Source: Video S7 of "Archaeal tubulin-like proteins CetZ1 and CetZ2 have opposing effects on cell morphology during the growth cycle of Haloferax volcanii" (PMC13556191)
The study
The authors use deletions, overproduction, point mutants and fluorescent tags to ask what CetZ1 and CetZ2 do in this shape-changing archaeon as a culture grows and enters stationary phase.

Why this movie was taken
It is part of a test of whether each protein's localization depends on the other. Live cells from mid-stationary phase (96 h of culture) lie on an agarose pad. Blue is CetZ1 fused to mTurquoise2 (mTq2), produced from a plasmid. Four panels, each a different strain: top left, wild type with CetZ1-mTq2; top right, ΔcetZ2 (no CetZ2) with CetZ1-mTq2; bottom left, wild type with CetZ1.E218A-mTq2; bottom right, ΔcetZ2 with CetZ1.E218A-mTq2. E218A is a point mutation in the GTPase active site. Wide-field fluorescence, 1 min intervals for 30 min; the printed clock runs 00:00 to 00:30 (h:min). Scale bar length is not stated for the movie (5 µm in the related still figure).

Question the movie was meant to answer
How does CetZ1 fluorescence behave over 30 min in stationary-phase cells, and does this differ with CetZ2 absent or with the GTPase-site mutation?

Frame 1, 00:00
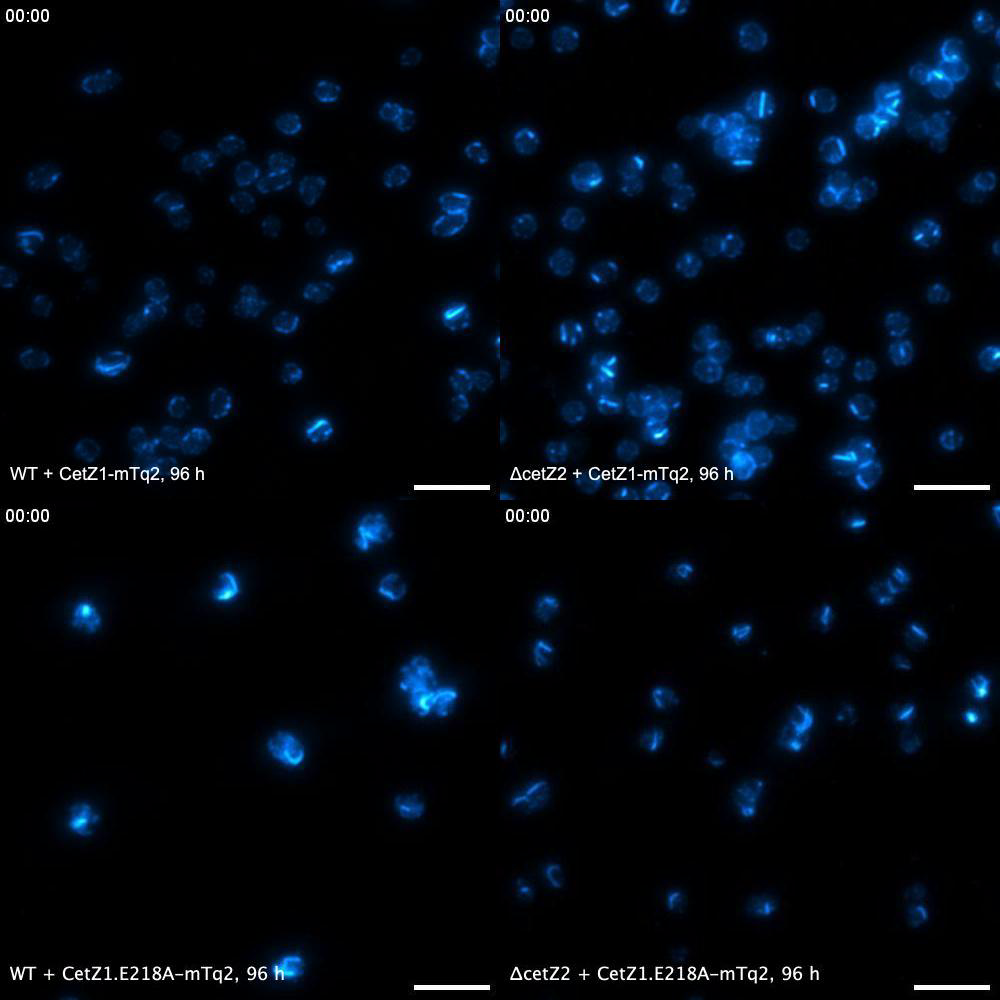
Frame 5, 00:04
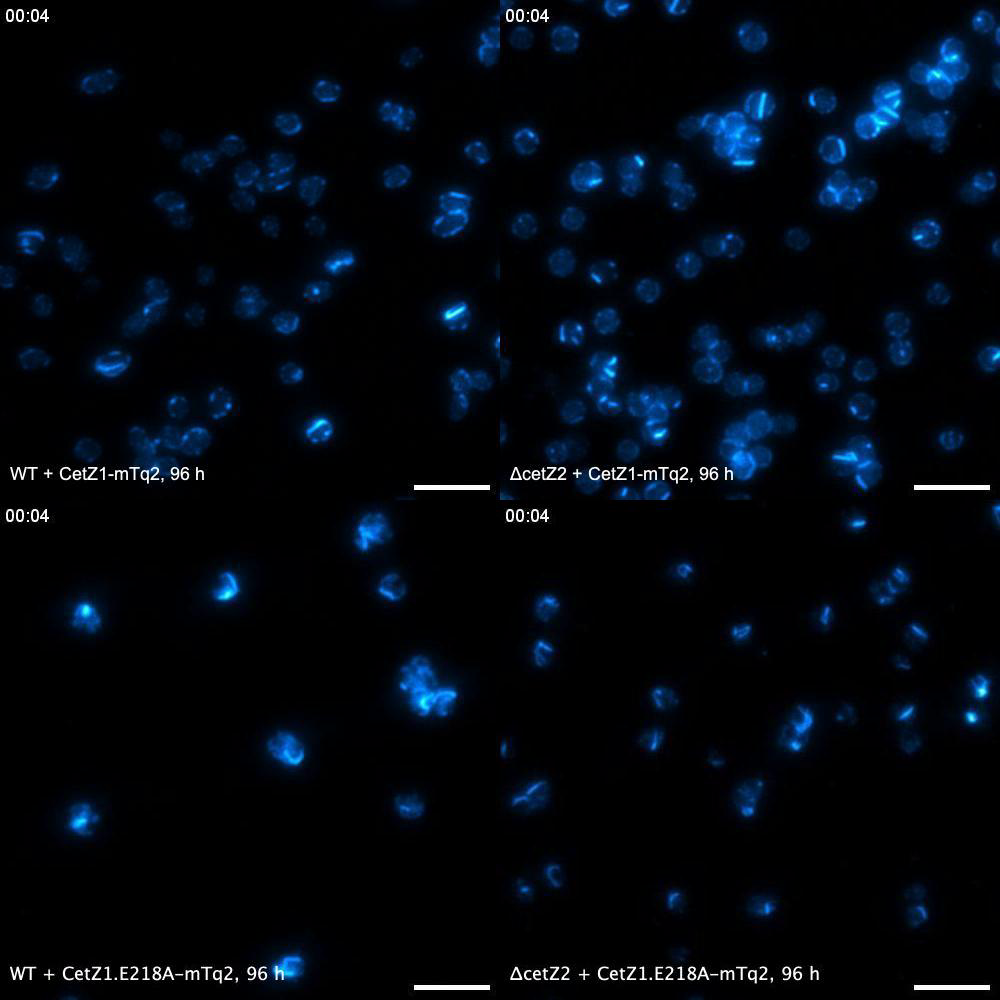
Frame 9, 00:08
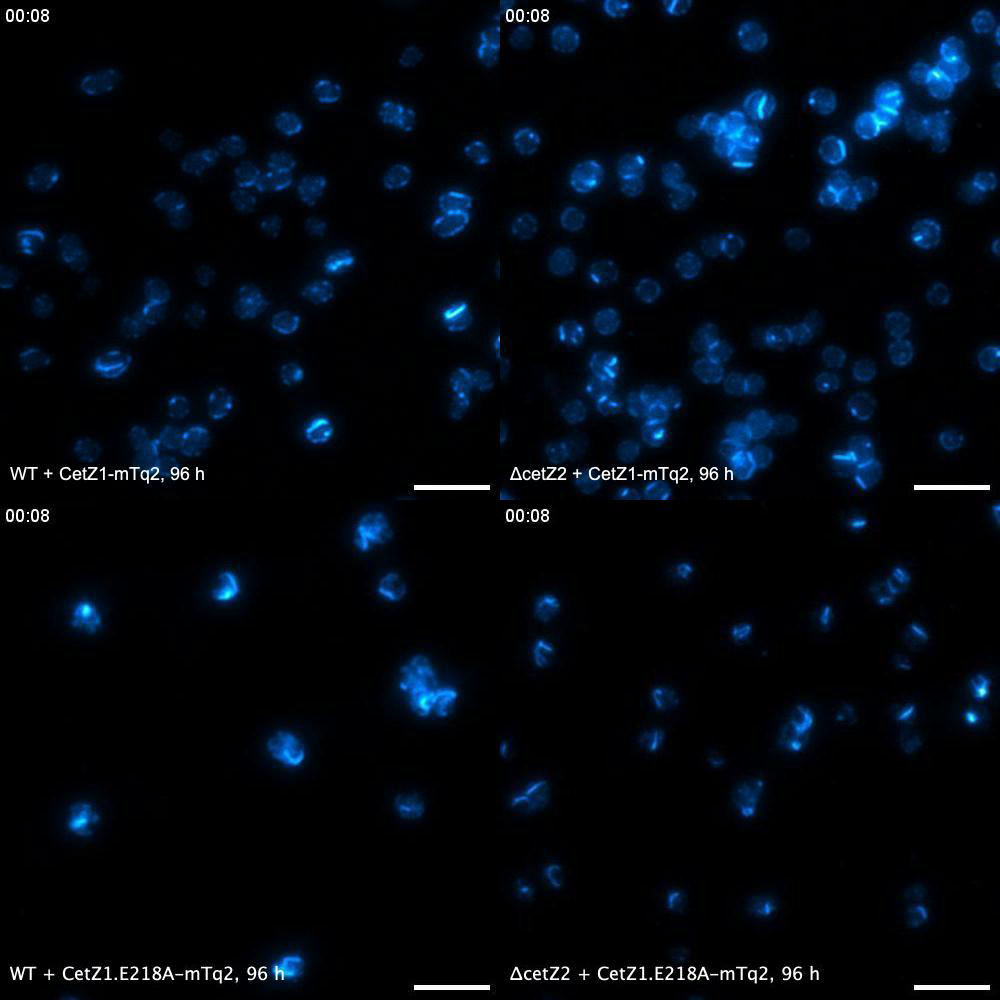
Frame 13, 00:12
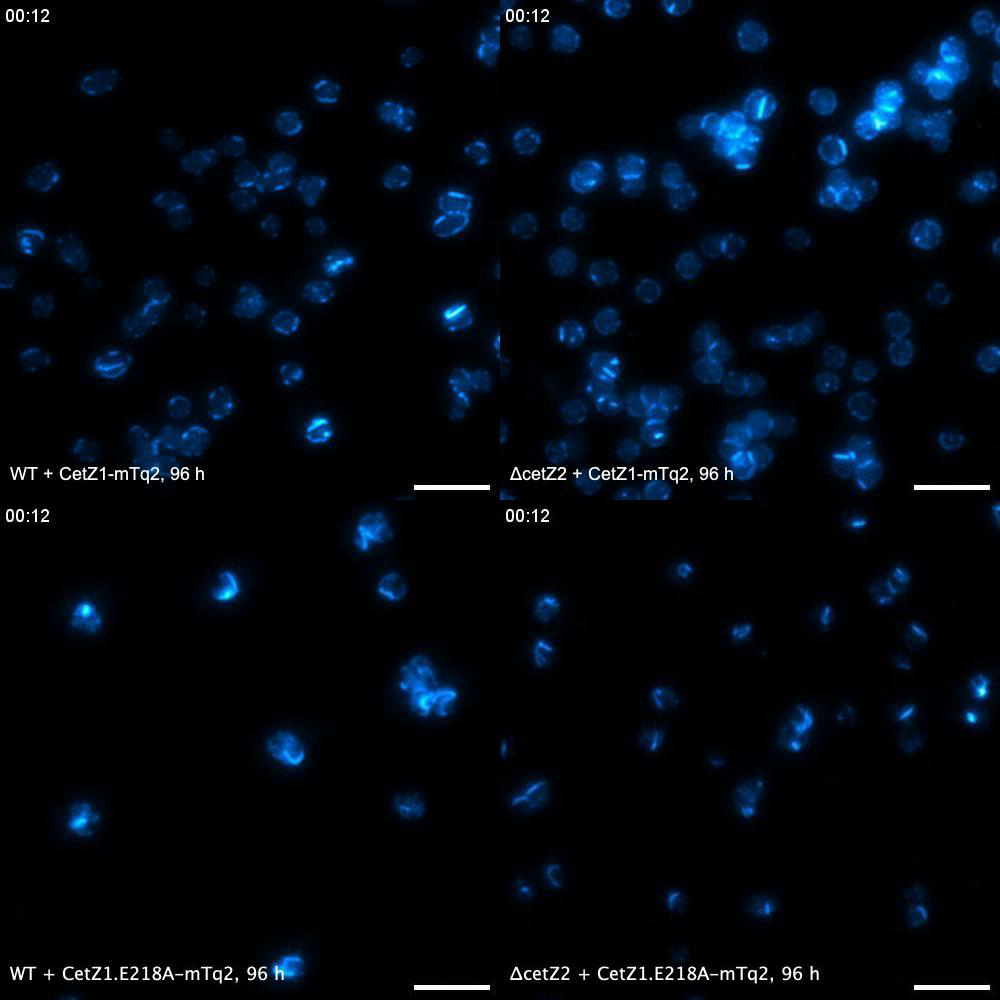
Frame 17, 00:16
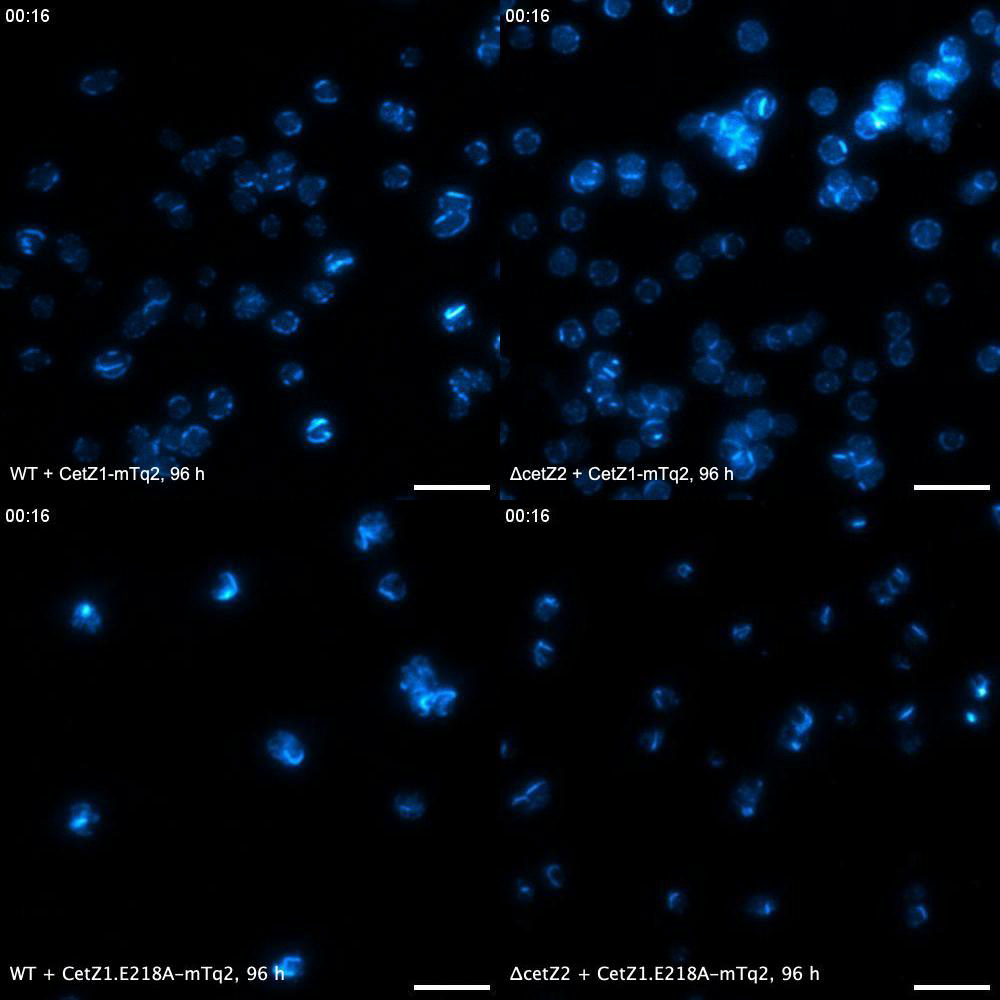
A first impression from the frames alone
CetZ1 rods collapse within minutes of each other in separate ΔcetZ2 cells, as if the population had received a common trigger. Seen: many ΔcetZ2 cells start with straight bright rods. In several cells that do not touch, the rods shorten to a focus and vanish, mostly between about 00:08 and 00:16, while wild-type bands mostly stay. Known: tubulin-family polymers shrink when hydrolysis outpaces GTP-bound subunit addition. Inference: the rods were stable enough to be common at 00:00, so their near-synchronous loss suggests a change in conditions, such as a fresh pad, oxygen, temperature, energy supply or short-wavelength excitation light. Cells without CetZ2 may be more sensitive to it. The movie would then show a response to mounting or imaging, not steady-state turnover. Only one field per strain is shown.

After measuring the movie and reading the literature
CetZ1 rods shrink one-way without CetZ2
In one filmed field of archaeal cells lacking CetZ2, 19 of 20 measured bright rods of the tubulin-like protein CetZ1 shortened within half an hour while thinner bands grew elsewhere; the authors already report the shrinking, and whether a shared trigger caused it could not be tested.

First, what could not be tested. No movie varies light, pad or waiting time, there is one field per strain, and none of three other movies opened shows CetZ1 in ΔcetZ2. The common trigger is therefore a hypothesis.

The rod loss itself is real. Straight CetZ1 rods in the ΔcetZ2 panel taper smoothly to a point and many disappear, including in cells touching no neighbour. With one rule for all panels, 19 of 20 ΔcetZ2 rods lost over 30% of their length, against 1 of 10 in wild type, 0 of 4 with E218A in wild type and 2 of 7 with E218A in ΔcetZ2. One ΔcetZ2 rod stayed, and the two mutant rods shortened slowly. Drift is negligible and mutant texture persists, so bleaching or movement is not the cause.

The claimed synchrony is weaker. Summed length holds for about 4 min, falls fastest at 9-15 min and ends at 42%. Seven of eight isolated rods crossed half length between 10 and 22 min, but over all shrinking rods only 10 of 19 did so at 8-16 min, and onsets span 0-19 min. One test favours a lag over random starts (P = 0.013); another does not (P = 0.14); early brightening could mimic a lag. There is no spatial gradient and no burst.

Assembly also continues. Of structures present at 30 min, 14 of 17 in ΔcetZ2 and 9 of 19 in wild type had grown during the movie, against 0 of 8 with E218A. By eye they are mostly thin bands at edges and contacts. This argues against general polymer collapse and suggests that neither normal-CetZ1 field is at steady state, while only one loses its rods. Whether rod subunits build the bands is untested: cell totals end anywhere from 0.64 to 1.32 in six rod-bearing cells, and intensities are processed.

Mounting remains plausible: culture to salt-water pad at 37 °C with violet light each minute. I give a common trigger about 0.35 and independent shrinking about 0.5. The fields are chosen examples, so 19 of 20 may not describe the culture.

The paper already states that some bright CetZ1 filaments shrink without CetZ2 and not in wild type, citing this video. Fig. S6, viewed, is static; main figures were not available as files. New here are only counts, kinetics and the growing bands. A loose parallel is the yeast quiescence bundle that shortens after refeeding. Best next test: separate ΔcetZ2 fields imaged once each at 0, 10, 20 and 30 min on salt-water and spent-medium pads.

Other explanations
1. Independent shrinking of unstable rods, no shared trigger (about 0.5). For: onsets 0-19 min, half-times 8 to 30+ min, no spatial gradient (P 0.45-0.50), neighbours no more alike (rank r -0.06), KS does not reject memoryless onsets (P = 0.14); texture change falls smoothly with no burst at 8-16 min. Against: rods common at the start are not replaced by equally bright ones.
2. Common trigger from mounting or imaging, with CetZ2 loss sensitising cells, including recovery from the spent-medium state (about 0.35). Needed tests, none available: light dose, pad medium, waiting time, replicate fields. For: culture to salt-water agarose pad, 37 °C, 400-453 nm light each minute; one-way net loss; onset spread narrower than memoryless (CV 0.65, simulated P = 0.013). Against: all items under rival 1; onset error of minutes, and early brightening with a frame-1 threshold may create the lag.
3. Bleaching, drift, focus, display or bleach correction as the cause of shortening (below 0.05): E218A panels, drift of 0.2 px or less, visible outlines and tapering kymographs speak against it. Histogram Matching bleach correction may still alter brightness of bands.
4. Tilt out of focus (below 0.05): does not taper rods to a point while the cell outline stays visible.
5. Field selection: Methods say small example fields were cropped, so 19/20 may overstate the culture; the paper says 'some' filaments. Cannot be excluded (no probability separately assigned).

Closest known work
PMC13556191 (source, opened): nearest; same cells and movie, reports shrinking without CetZ2 and not in WT. Left as new: counts, rate, timing spread and the bands that grow in both strains.
PMC10963028 (opened at passages): quiescent-yeast microtubule bundle shortens without thinning after re-feeding on a pad; differs in organism, nutrient trigger and kinesin-8.
PMC13394414 (opened at passages): Asgard tubulin with ultrarapid catastrophe in vitro; here rods taper slowly.
PMC11621097 (opened at passages): MinD and CetZ1 localization; no rod loss or CetZ2 result in the passages read.
PMC12240190 (abstract opening only): secreted molecule in conditioned medium induces the disk transition; a lead for loss of a spent-medium signal, not a test.

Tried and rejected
Synchronous burst at 8-16 min: individual timings are broad (10/19 in that window) and texture change has no burst. Spatially graded trigger: no correlation of half-time with x or y. Starting length setting timing: rho 0.34, P = 0.16. Uniform onsets over 0-20 min: rejected (P = 0.0035), memoryless: P = 0.14 by KS and 0.013 by CV simulation, so mixed. Simple structure counts: low threshold 34 to 45 in ΔcetZ2, i.e. no net loss once thin bands count; middle threshold 16 to 8 vs 8 to 12 in WT; the highest is probably caption and scale bar only. Per-rod tracking was used instead. Mass conservation: not demonstrable. WT cell mean rising 97 to 120 was not read as synthesis because intensities are processed.

